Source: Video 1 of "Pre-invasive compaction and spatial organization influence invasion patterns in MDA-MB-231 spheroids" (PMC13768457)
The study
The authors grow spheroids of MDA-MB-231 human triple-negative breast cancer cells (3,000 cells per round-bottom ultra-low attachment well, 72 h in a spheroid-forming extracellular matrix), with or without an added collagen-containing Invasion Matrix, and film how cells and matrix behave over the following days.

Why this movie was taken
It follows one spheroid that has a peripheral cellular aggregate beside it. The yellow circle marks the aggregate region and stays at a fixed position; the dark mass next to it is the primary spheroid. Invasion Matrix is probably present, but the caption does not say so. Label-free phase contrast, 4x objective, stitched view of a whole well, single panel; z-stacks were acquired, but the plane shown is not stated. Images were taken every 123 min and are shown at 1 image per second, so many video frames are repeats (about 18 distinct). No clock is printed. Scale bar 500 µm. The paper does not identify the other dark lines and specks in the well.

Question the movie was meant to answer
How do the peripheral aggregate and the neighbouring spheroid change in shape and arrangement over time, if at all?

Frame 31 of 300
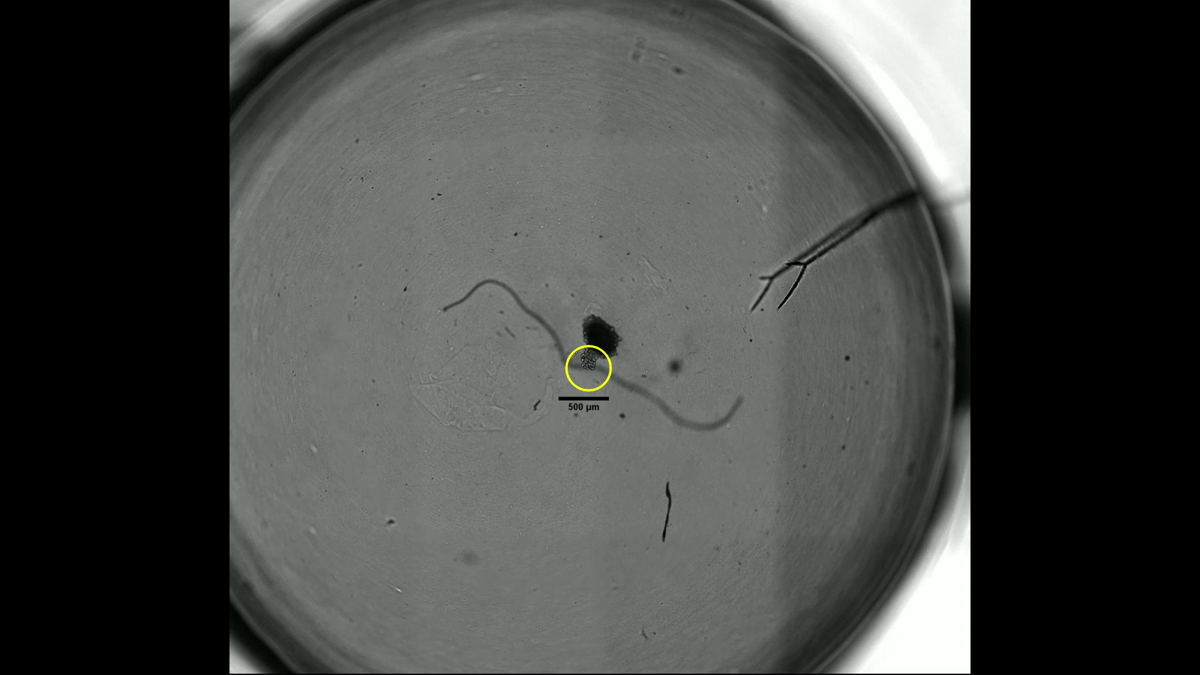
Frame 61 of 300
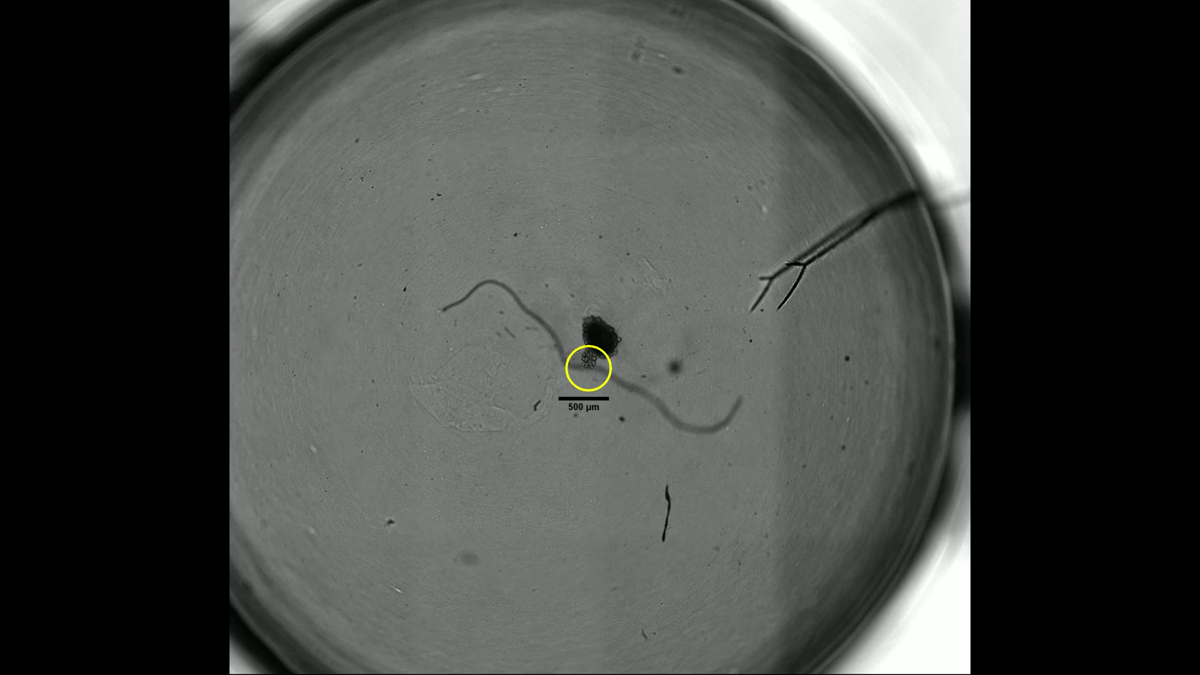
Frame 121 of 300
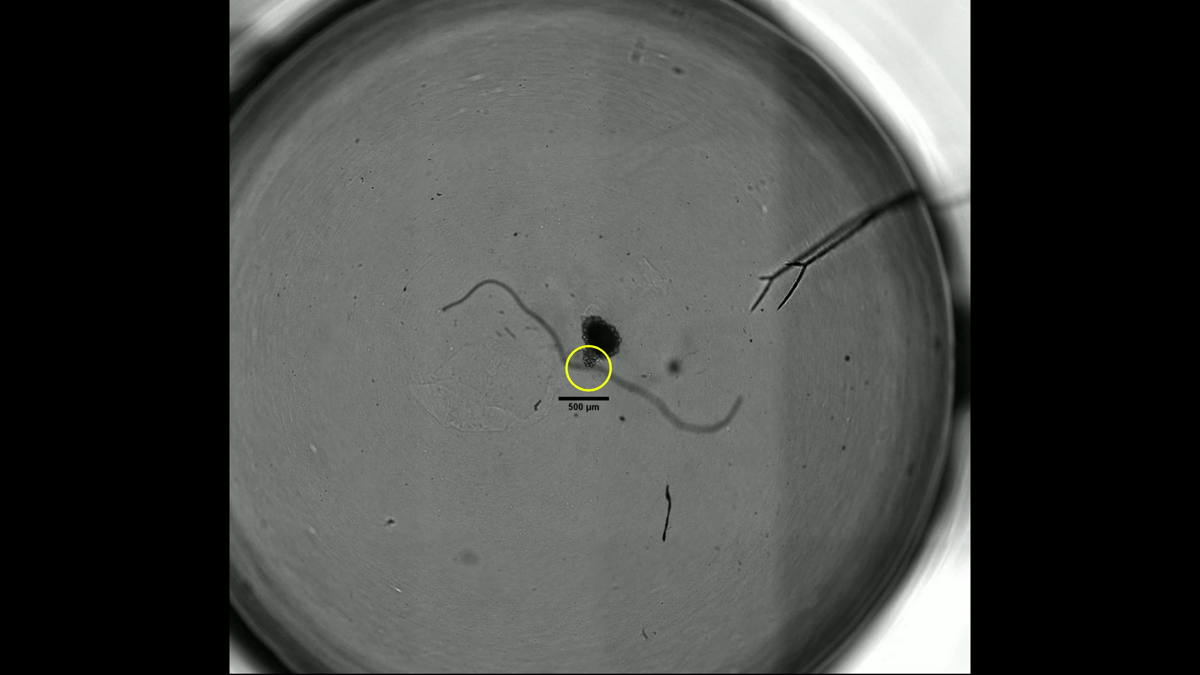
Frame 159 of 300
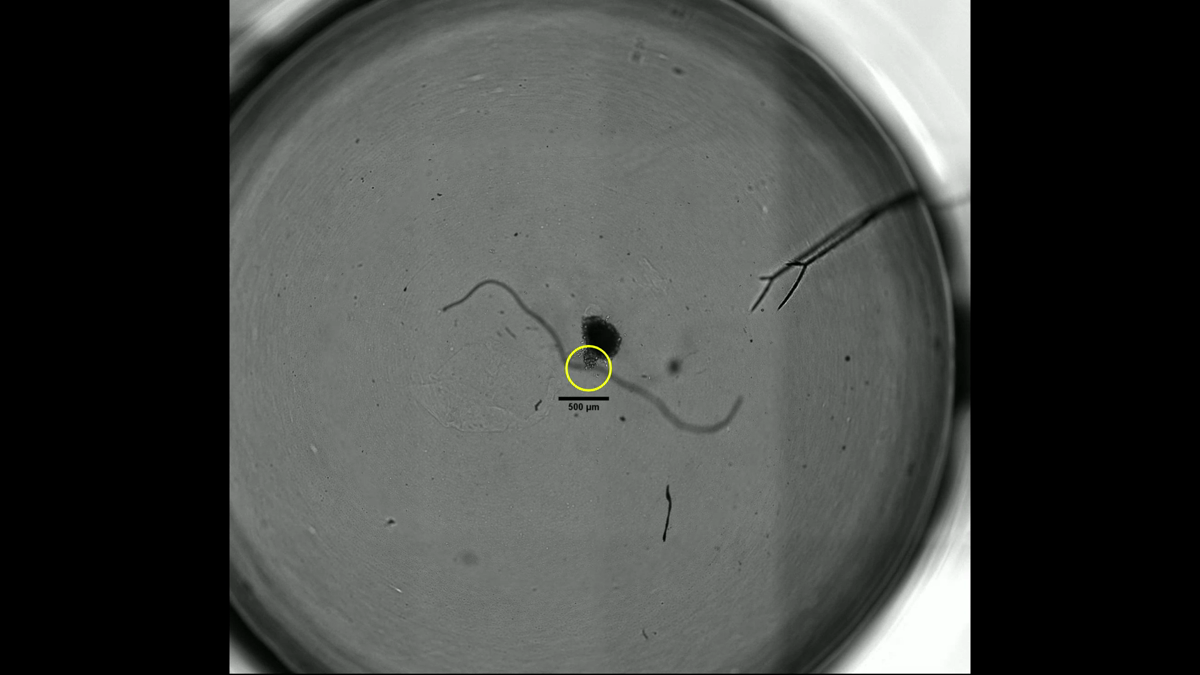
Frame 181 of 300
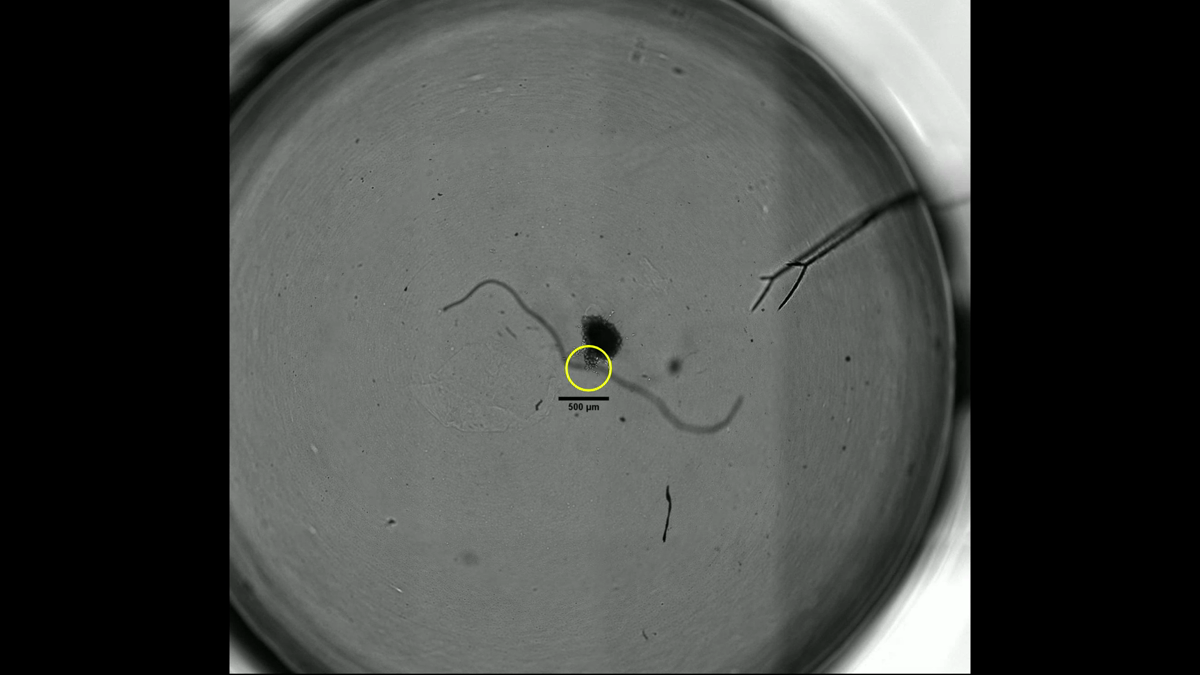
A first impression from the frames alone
The satellite first tightens against the spheroid, then opens into an invasive fan. Seen: by frames 61-121 the aggregate is coarser, darker, slightly shorter and less distinct from the spheroid. From frame 181, and clearly by 241-273, its outer end opens into cell files reaching about 200-230 µm while its base stays attached. An aggregate being absorbed would keep shrinking into the spheroid, and loose debris would scatter without tightening first. Inference: contraction and attachment may give its cells the anchorage needed for outward traction, so the satellite becomes a second invasion source. Size-based spheroid scoring would miss this or count it as spheroid growth. This is one spheroid, and the early tightening is subtle.

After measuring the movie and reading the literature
Side clump tightens, then spreads; already published
In one well, a small clump of breast cancer cells stuck to a larger tumour ball shrinks by about a third over six to eight hours and then sends out branching files of cells, as the paper itself reports; whether the tightening causes the spreading is untested.

No test of cause could be made here: there is no inhibitor, no z-stack of this well, and only two of the paper's nine aggregate-bearing spheroids were identified among the movies opened. What follows is one satellite in one well, with one independent comparison.

A small clump of loosely packed cancer cells sits against a dense MDA-MB-231 spheroid. The first reader saw it tighten and then open into a fan. That sequence is real. The movie contains ten distinct images, about 18.5 h, and a supplementary file of the same well shows them more sharply. There the clump's outline shrank about 36% in 6-8 h, its tip moved about 57 µm toward the core, and it then spread to about 185 µm beyond the compacted position by image 10. The core did not shrink, and three thresholds agreed on the area. The clump darkened while background and fibre barely changed. Texture of nearby debris also fell slightly at image 5, so focus may add to the darkening, and one plane cannot exclude some tilting.

The idea that tightening supplies the grip for the fan is unproven. Measured from the most compact image, three of five other sectors grew outward by image 6, whereas the satellite tip grew clearly at image 7; the remaining two sectors did not lead. The image-6 margins are small, the leading flank adjoins the clump, and the clump has a small spur by images 4-5, so any lag is at most about two hours. In the one independent aggregate, MOESM9, a spike is visible at image 2 with a hole still open inside the clump. There, tightening and protrusion overlap. Against my reading, that aggregate also leads its core, as the paper describes. In MOESM11 a loose lobe fans early with no distinct tightening seen (by eye). The spheroid without Invasion Matrix has no satellite, so it tests nothing here.

By images 14-24 most clump cells appear to lie in a network joined to the core by a thin stalk. The clump is one source of invading cells among several. Whether they invade matrix or crawl along the well bottom cannot be told, as the authors say.

The paper reports the finding directly: compaction in 9 of 9 spheroids with aggregates, preceding protrusions, with this video as the example. It proposes contractility and says cause is unproven. Related work links spheroid tension to invasion and finds contractility necessary but insufficient. Figure images could not be opened. What is left is a small qualification about timing, resting on two spheroids. Interest is low.

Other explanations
1. Tightening supplies anchorage the fan needs (the first reader's causal reading): about 20%. For: order in this well, and the paper's 9/9 statement. Against: spikes before closure in 1 of 1 independent aggregate (MOESM9), and 3 of 5 other sectors growing by image 6 in this well. Neither excludes it: the outer cells could have tightened locally, and there is no perturbation. 2. Focus or depth overlap, or the clump tilting or sinking under the spheroid, gives apparent tightening: about 10%. For: single plane, and texture falls in satellite and debris at image 5. Against: length and area fall at three thresholds while core area does not. Only the z-stack could settle it. 3. Absorption by the spheroid: about 5%. For: tip moves inward about 57 µm. Against: it stays distinct to image 10 and cells leave outward. 4. Stage drift or a stitching jump: rejected; the change is internal to the spheroid and lasts over images 3-7. 5. Migration along the well bottom rather than matrix invasion: open and compatible with all of these; the in-focus files form a flat network while the corona is blurred, and the paper says it cannot separate the two.

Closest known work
PMC13768457 (source, opened): same spheroid, same sequence and the same proposed link to contractility. Left as new: only a measured area/length curve for one satellite and a sector onset comparison. PMC4896628 (nearest other paper, opened, passages): spheroids in collagen I contract the matrix at once, first cells leave at 9 h, and cutting the collagen to relax tension reduces invasion; whole spheroids, no satellite. PMC4587946 (opened, passages): MDA-MB-231 aggregates are stellate in basement membrane extract; contractility is necessary but insufficient to predict invasion in collagen; initial invading cells at 2 h; no satellite compaction in the passages read. PMC11665421 (not opened, search opening only): onset of invasion correlates with matrix porosity and vimentin. PMC7192581 (not opened, search opening only): collective contractile forces of spheroids in collagen.

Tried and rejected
Phase-correlation registration on a distant box gave a 4 px jump at image 2, apparently from a different stitch tile; the two landmarks used instead still disagree there (-4.0 and 0.2 px), so the internal tip-to-core distance was relied on. The first core mask picked up the dark well edge (about 0.7 mm2) and was redone. Sector onsets against the image-1 outline penalised the shrunken satellite, so they were repeated against image-5 and image-4/5 outlines. MOESM9 segmentation catches some protrusions and is unstable from image 8; only images 1-6 are quoted. The out-of-focus separate clump in MOESM9 becomes star-shaped by images 36-46 without visibly touching the spheroid, but is too blurred to tell whether it tightened. The idea that the satellite is the only invasion source is rejected for this spheroid.

